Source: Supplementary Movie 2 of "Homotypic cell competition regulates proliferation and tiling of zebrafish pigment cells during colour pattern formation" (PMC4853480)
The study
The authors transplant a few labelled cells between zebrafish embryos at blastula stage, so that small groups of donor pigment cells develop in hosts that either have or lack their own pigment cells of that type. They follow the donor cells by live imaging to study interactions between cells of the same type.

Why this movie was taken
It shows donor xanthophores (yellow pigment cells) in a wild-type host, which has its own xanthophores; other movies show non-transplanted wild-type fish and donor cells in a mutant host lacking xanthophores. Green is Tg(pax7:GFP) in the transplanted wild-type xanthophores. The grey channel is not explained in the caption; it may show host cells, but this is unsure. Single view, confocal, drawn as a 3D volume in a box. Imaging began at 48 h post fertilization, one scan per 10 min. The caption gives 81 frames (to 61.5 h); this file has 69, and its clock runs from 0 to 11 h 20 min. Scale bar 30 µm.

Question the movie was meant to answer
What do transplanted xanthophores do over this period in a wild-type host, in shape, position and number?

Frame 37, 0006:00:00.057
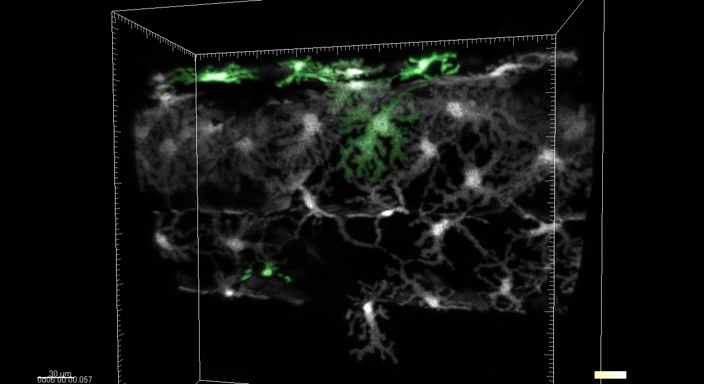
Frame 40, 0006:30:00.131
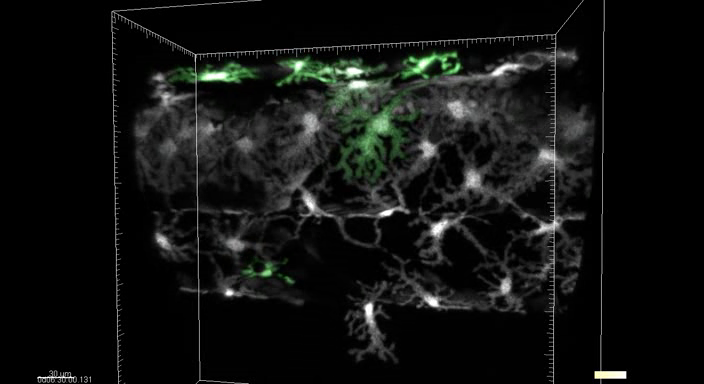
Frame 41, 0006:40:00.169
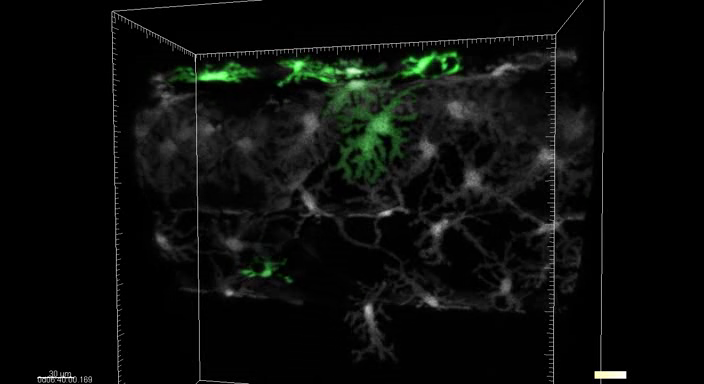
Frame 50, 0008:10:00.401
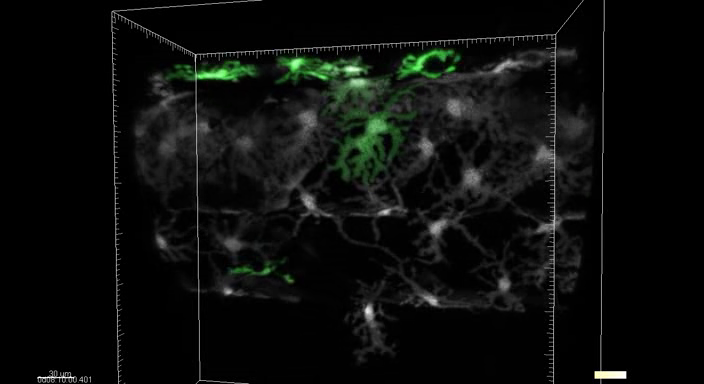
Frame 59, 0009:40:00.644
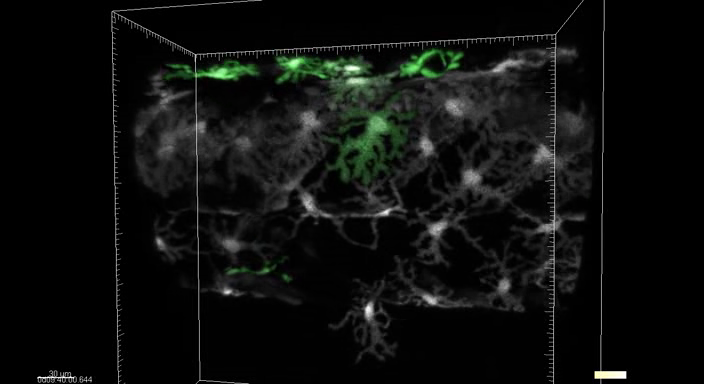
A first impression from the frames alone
A long contact is lost close to the point where a new, shorter contact formed. Frames show a sequence of partner changes. The midflank stub meets the neighbouring cell's long process at about 5 h 50 min and closes a loop. At 9 h 20-9 h 40 min the part of the process beyond the loop, running to the lower cell, is lost, and the loop is kept with almost no tail. The break therefore lies near the new junction, not at the lower cell's tip. Inference: a near partner replaces a far one, because resources, tension or adhesion shift to the shorter link, or contact triggers a delayed local pruning. Immediate contact repulsion does not predict a loop that stays closed while the distal segment is lost. One event cannot separate this from chance.

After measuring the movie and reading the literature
Pigment-cell arms swap contacts; cause not shown
In one event in one live zebrafish, a long link between two pigment cells parted about 11 micrometres from a contact made nearly four hours earlier, and the shorter loop survived; none of four other loops followed by eye behaved this way, so there is no sign of a rule.

The tests that would decide the first reader's idea cannot be run here: cutting or perturbing a link, separate labels for each cell, and a z-stack to prove touching. The test that could be run, whether other loops behave the same way, came out against it: 0 of 4 loops followed by eye in two other movies lost the limb beyond the loop while keeping the loop. In Movie 1 one loop limb vanished, one loop opened together with its onward link, and one cross-bridge was lost while the long link stayed. In Movie 3 the older limb of the loop itself was lost. This is a small sample, not a rate.

The event itself, one in one fish, is real in outline. A midline stub joins its neighbour's long process at about 5 h 40 min (link strength 0.12 to 0.66, frames 33-35). Between 9 h 20 and 9 h 30 min the link onward to a lower cell falls from 0.58 to 0.17, then 0.08. The loop stays closed in every remaining scan. The first gap lies about 11 µm below the junction, and both ends then draw back, the upper one halting about 4 µm from the loop. Drift, repeats and the gain drop at frame 41 do not explain it.

What set the place of the break is unresolved. I first took it for an old boundary between two cell tips. In its favour, the link was thinnest 16-20 pixels below the junction in 13 of 13 frames before the loop closed, and the lower limb had been joined to the stub in frame 1. Against it, that stretch had filled in during the last 8 frames, and the shallow weak point lay nearer the junction in 8 of 8. Ownership of the lost segment is therefore about even.

Causation by the new contact is weak for other reasons. The lag is nearly four hours, the long link strengthens before failing, and breaks occur with no joined loop at the site: one here at frames 1-2 and one clean case in Movie 1. A second Movie 1 case that I had cited is withdrawn because a junction was nearby.

The source paper already reports filopodia that make and lose contacts, and shows it in Figure 3; Figures 1 and 2 and the supplement add nothing on this event. The nearest outside idea is adhesion points that limit retraction in fly axons. That could explain the surviving loop, but on one event it stays a guess. I rate ordinary contact turnover at about 75%.

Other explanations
1. Near partner replaces far partner (resources, tension, adhesion): about 7%. For: the order of events in 1 event; weak minimum moves nearer the junction in frames 50-57; in Movie 3 a newer strand outlives an older one (frames 66-76), though there the lost limb is part of the loop and both belong to one cell by eye. Against: nearly 4 h lag; long link strengthens first; in Movie 1 frames 48-52 a cross-bridge is lost and the long link kept.
2. Delayed local pruning caused by contact: about 5%. For: closeness in 1 event. Against: 0 of 4 other loops; breaks without a joined loop, 1 here and 1 in Movie 1.
3. Junction as a stop for withdrawal after an unrelated break: about 8%. For: left end recedes about 7.6 µm and halts; stub link strengthens to 0.7-1.1. Comparison: in Movie 1 the upper edge of one clean gap moved from y 252 to 239 over frames 14-28 without such a stop, not drift-corrected. One against one.
4. Depth overlap or rendering threshold: about 5% as the main cause. The loss is not at a display step and the ends move apart.

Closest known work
Nearest, opened: PMC4853480 (source): same cell type and stage, contacts made and lost by filopodia. Left as new: the timed description of one loop and break only.
PMC5869020 (opened): fly axon filopodia retract only to the last stable adhesion punctum; same stop rule, different cells, with markers.
PMC5155543 (opened): xanthophores retract before melanophores; different partner and stage.
PMC4764569 (opened): airinemes and short filopodia; different projections.
PMC3877381 (not opened; abstract opening): protrusion collapse on homotypic contact in neural crest.

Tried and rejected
My first submission called the break site an already thin boundary. A frame-by-frame check showed that it was filled in the last 8 frames, so this was lowered and removed from the title. I also cited Movie 1 frames 33-36 as a break without a junction; checks show a junction with a neighbouring process there (seen in frames 25-32), so it is withdrawn as a control and counted as a loop that opened. First geodesic path followed the midline in most frames, replaced; fixed-path stub measure was drift-sensitive, replaced by connectivity in a check. Right-hand link to the lower cell weakened from about 0.6 to 0.10 at frame 41 but also dipped to 0.10 at frame 13 and partly recovered to about 0.4, so it does not establish withdrawal by the lower cell. In Movie 1 the column measure already shows short sub-threshold gaps in frames 8-13, so its break time is approximate.

